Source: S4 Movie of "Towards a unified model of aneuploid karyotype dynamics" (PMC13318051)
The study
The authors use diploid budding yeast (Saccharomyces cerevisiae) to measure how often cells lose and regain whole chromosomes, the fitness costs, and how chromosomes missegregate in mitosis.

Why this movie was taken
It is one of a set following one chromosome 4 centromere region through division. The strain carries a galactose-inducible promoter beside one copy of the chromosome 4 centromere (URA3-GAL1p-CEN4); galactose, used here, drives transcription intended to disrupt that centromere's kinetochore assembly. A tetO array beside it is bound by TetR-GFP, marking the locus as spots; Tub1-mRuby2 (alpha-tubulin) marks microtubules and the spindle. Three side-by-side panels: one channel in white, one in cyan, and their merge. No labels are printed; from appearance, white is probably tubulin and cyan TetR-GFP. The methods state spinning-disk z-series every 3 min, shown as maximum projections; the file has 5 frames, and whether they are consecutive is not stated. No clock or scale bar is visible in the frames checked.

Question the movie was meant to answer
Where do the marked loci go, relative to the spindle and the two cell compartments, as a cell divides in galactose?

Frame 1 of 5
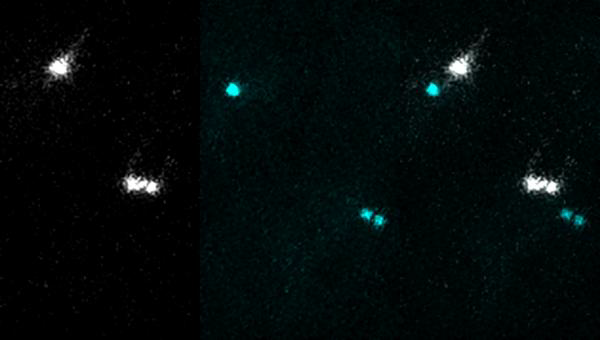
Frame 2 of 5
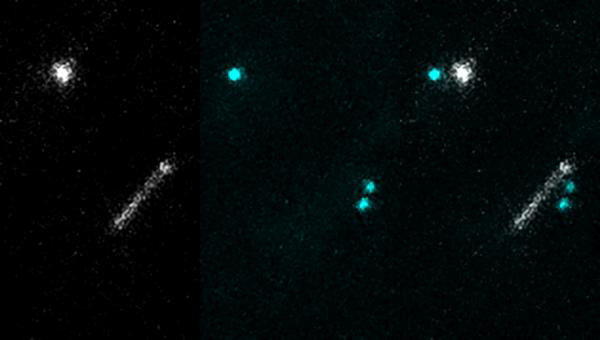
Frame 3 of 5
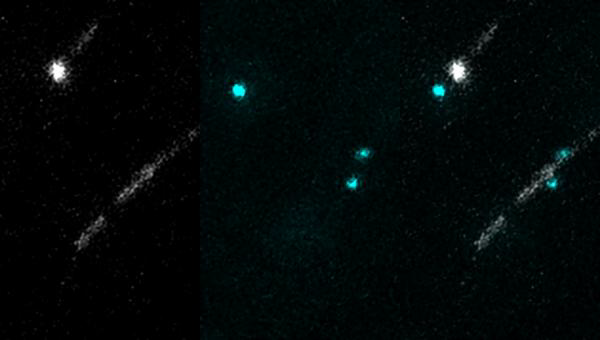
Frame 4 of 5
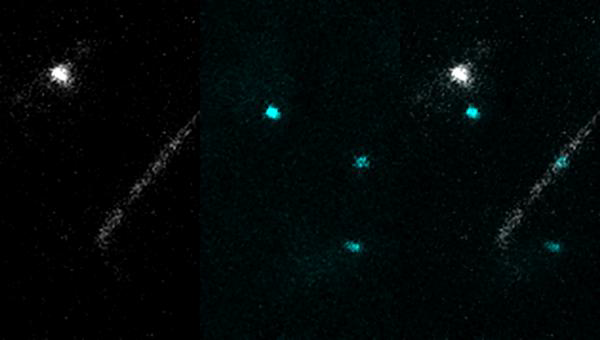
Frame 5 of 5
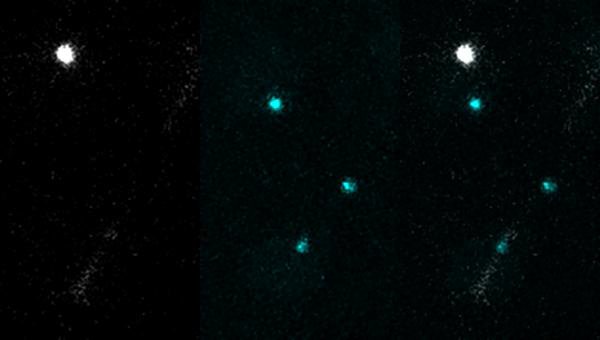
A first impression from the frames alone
One CEN4 sister apparently returns to the mother side while the other stays put, before the spindle comes apart. Seen: pairing nearest spots, one sister barely moves and stays over the spindle, while the other shifts back toward the mother side. The gap between them rises about 2.5-fold in one interval. The Tub1 rod is still nearly continuous in frame 4, so spindle collapse did not trigger this. Known: a captured centromere normally goes to a pole early in anaphase. Inference: stretched, still-linked arms could have let go and recoiled, nuclear flow could have carried one sister, or a late microtubule could have caught it. The jump in only one sister suggests that the two feel different restraints.

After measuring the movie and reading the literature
Detached chromosome copy falls back into mother cell
In one yeast cell whose chromosome 4 centromere had been switched off, two sister copies reached the channel between mother and bud, then one moved quickly back into the mother while the other stayed near the channel; the source paper already shows and describes this in the same cell.

The observation is real in 1 of 1 dividing cell, and the paper already shows it. What is untested comes first: this movie has no histone or kinetochore marker, so the cause cannot be read from it, and the Nuf2 figure (S9) could not be opened.

The two CEN4 sisters lie off the short spindle and reach the neck as it elongates. Between frames 3 and 4 one moves 8.6 px and the other 63 px, and their gap rises from 32.6 to 85.7 px. The neighbouring cell shifts about 4 px. If the spots exchanged identity, the returning sister would have moved 94 px; one copy still ends in the mother and one near the neck.

Two words in the first reading need narrowing. Against the authors' neck line, read by eye, the mover began just on the mother side, so 'returns' means from the neck, not shown from the bud. 'Stays put' is also loose: the other sister moves 8 px motherward and by frame 5 is just on the mother side.

The spindle is still a rod in frame 4, with a dim stretch, and broken in frame 5, where the authors mark cytokinesis. Spindle collapse is thus an unlikely trigger, though order within the interval is hidden. The mover leaves the spindle axis, from 11 to 49 px.

The comparison movies weaken the inference about restraints. Steps of 38-72 px occur in S2 and S3, and step ratios as large as here (7.3) occur in S5 (9.9). Only the gap stands out: detached pairs in S2 and S3 stay within 38 px. The same mother-directed event appears in 0 of 5 other movies. S5 has a one-sister jump into the bud; S6 has none at bridge resolution.

The paper calls this Alternative Type 2, in 10 of 60 cells: loci reach the neck, then move into the bud or back into the mother. It found bridges in every histone-tagged Type 2 cell and reports no Nuf2 on such pairs. Release of a chromatin link is the best inferred cause (about 0.55), with free drift a fair rival (about 0.3) and late microtubule capture less likely (about 0.1). The nearest other paper, PMC4851351, saw one focus of an inactivated centromere move late to a pole, more slowly.

What is left is small: in this one cell the jump comes before the cytokinesis mark, whereas the text describes rapid movement at cytokinesis. The printed figure shows it. I score the finding low.

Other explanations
(1) Free drift or nuclear flow of an unattached sister, about 0.3. For: single-interval steps of 38-72 px occur in S2 and S3, so 63 px is not exceptional, and very unequal steps are common in S5 and S6. Against: the detached-pair gap never exceeds 38 px in S2 or 22 px in S3, against 86 px here.

(2) Late microtubule capture, about 0.1. For: in PMC4851351 an inactivated centromere moved late to a pole, and in each time lapse only one focus did so. That one-sided movement resembles this. Against: 0.29 um/min there, though endogenous centromeres move at about 1 um/min, so speed alone does not exclude capture; here the spot leaves the spindle axis and is about 60 px from the lower spindle end in frame 4; the paper reports no Nuf2 on Type 2 pairs, not tested in this cell. In frame 5 the mover does lie against the remaining mother half-spindle, which counts slightly for capture.

(3) Projection, rotation or drift artefact, about 0.05. Neighbour drift is about 4 px, but z motion and local rotation are not measured.

Separate from cause: an identity swap (about 0.2) would change which sister moved, not that one ended in the mother. Spindle collapse as trigger is disfavoured, but collapse and jump order within one interval is unseen.

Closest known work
PMC13318051 (source, opened): same cell, event and class, with a linkage explanation. Left over: only the gap measurement and the timing remark.

PMC4851351 (opened; nearest other paper): GAL-CEN3 with lacO; foci lag in the mother near the neck, and one focus per time lapse moves late to a pole at 0.29 um/min. Same: centromere inactivation, lag near the neck, one-sided late movement. Differs: movement there is poleward and slower, and read as transient centromere function.

PMC2938479 (opened): anaphase arms stretch and recoil, condensin-dependent. Differs: centromeres work and the recoiling parts are arm regions.

PMC7886193 (abstract only): kinetochore-independent sister separation of acentrics in fly neuroblasts.

PMC8009378 (abstract only): dicentric breakage and repair in yeast.

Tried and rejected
Identity swap and neighbour drift do not remove the event. Step inequality was tried as a signature of different restraints and rejected: ratios as high occur in S5 and S6 without such an event. Step length was rejected too, since S3 has a 72 px step. Nuclear haze places the mover nearer the mother lobe (72 to 41 px from the haze peak between frames 3 and 4), but haze is only about 2-fold above background. The frame-5 spindle fit was discarded for noise. S5 and S6 have a different scale, so only ratios are compared. Minimum-distance pairing also swaps the sisters between frames 1 and 2, so long tracks are not trusted.

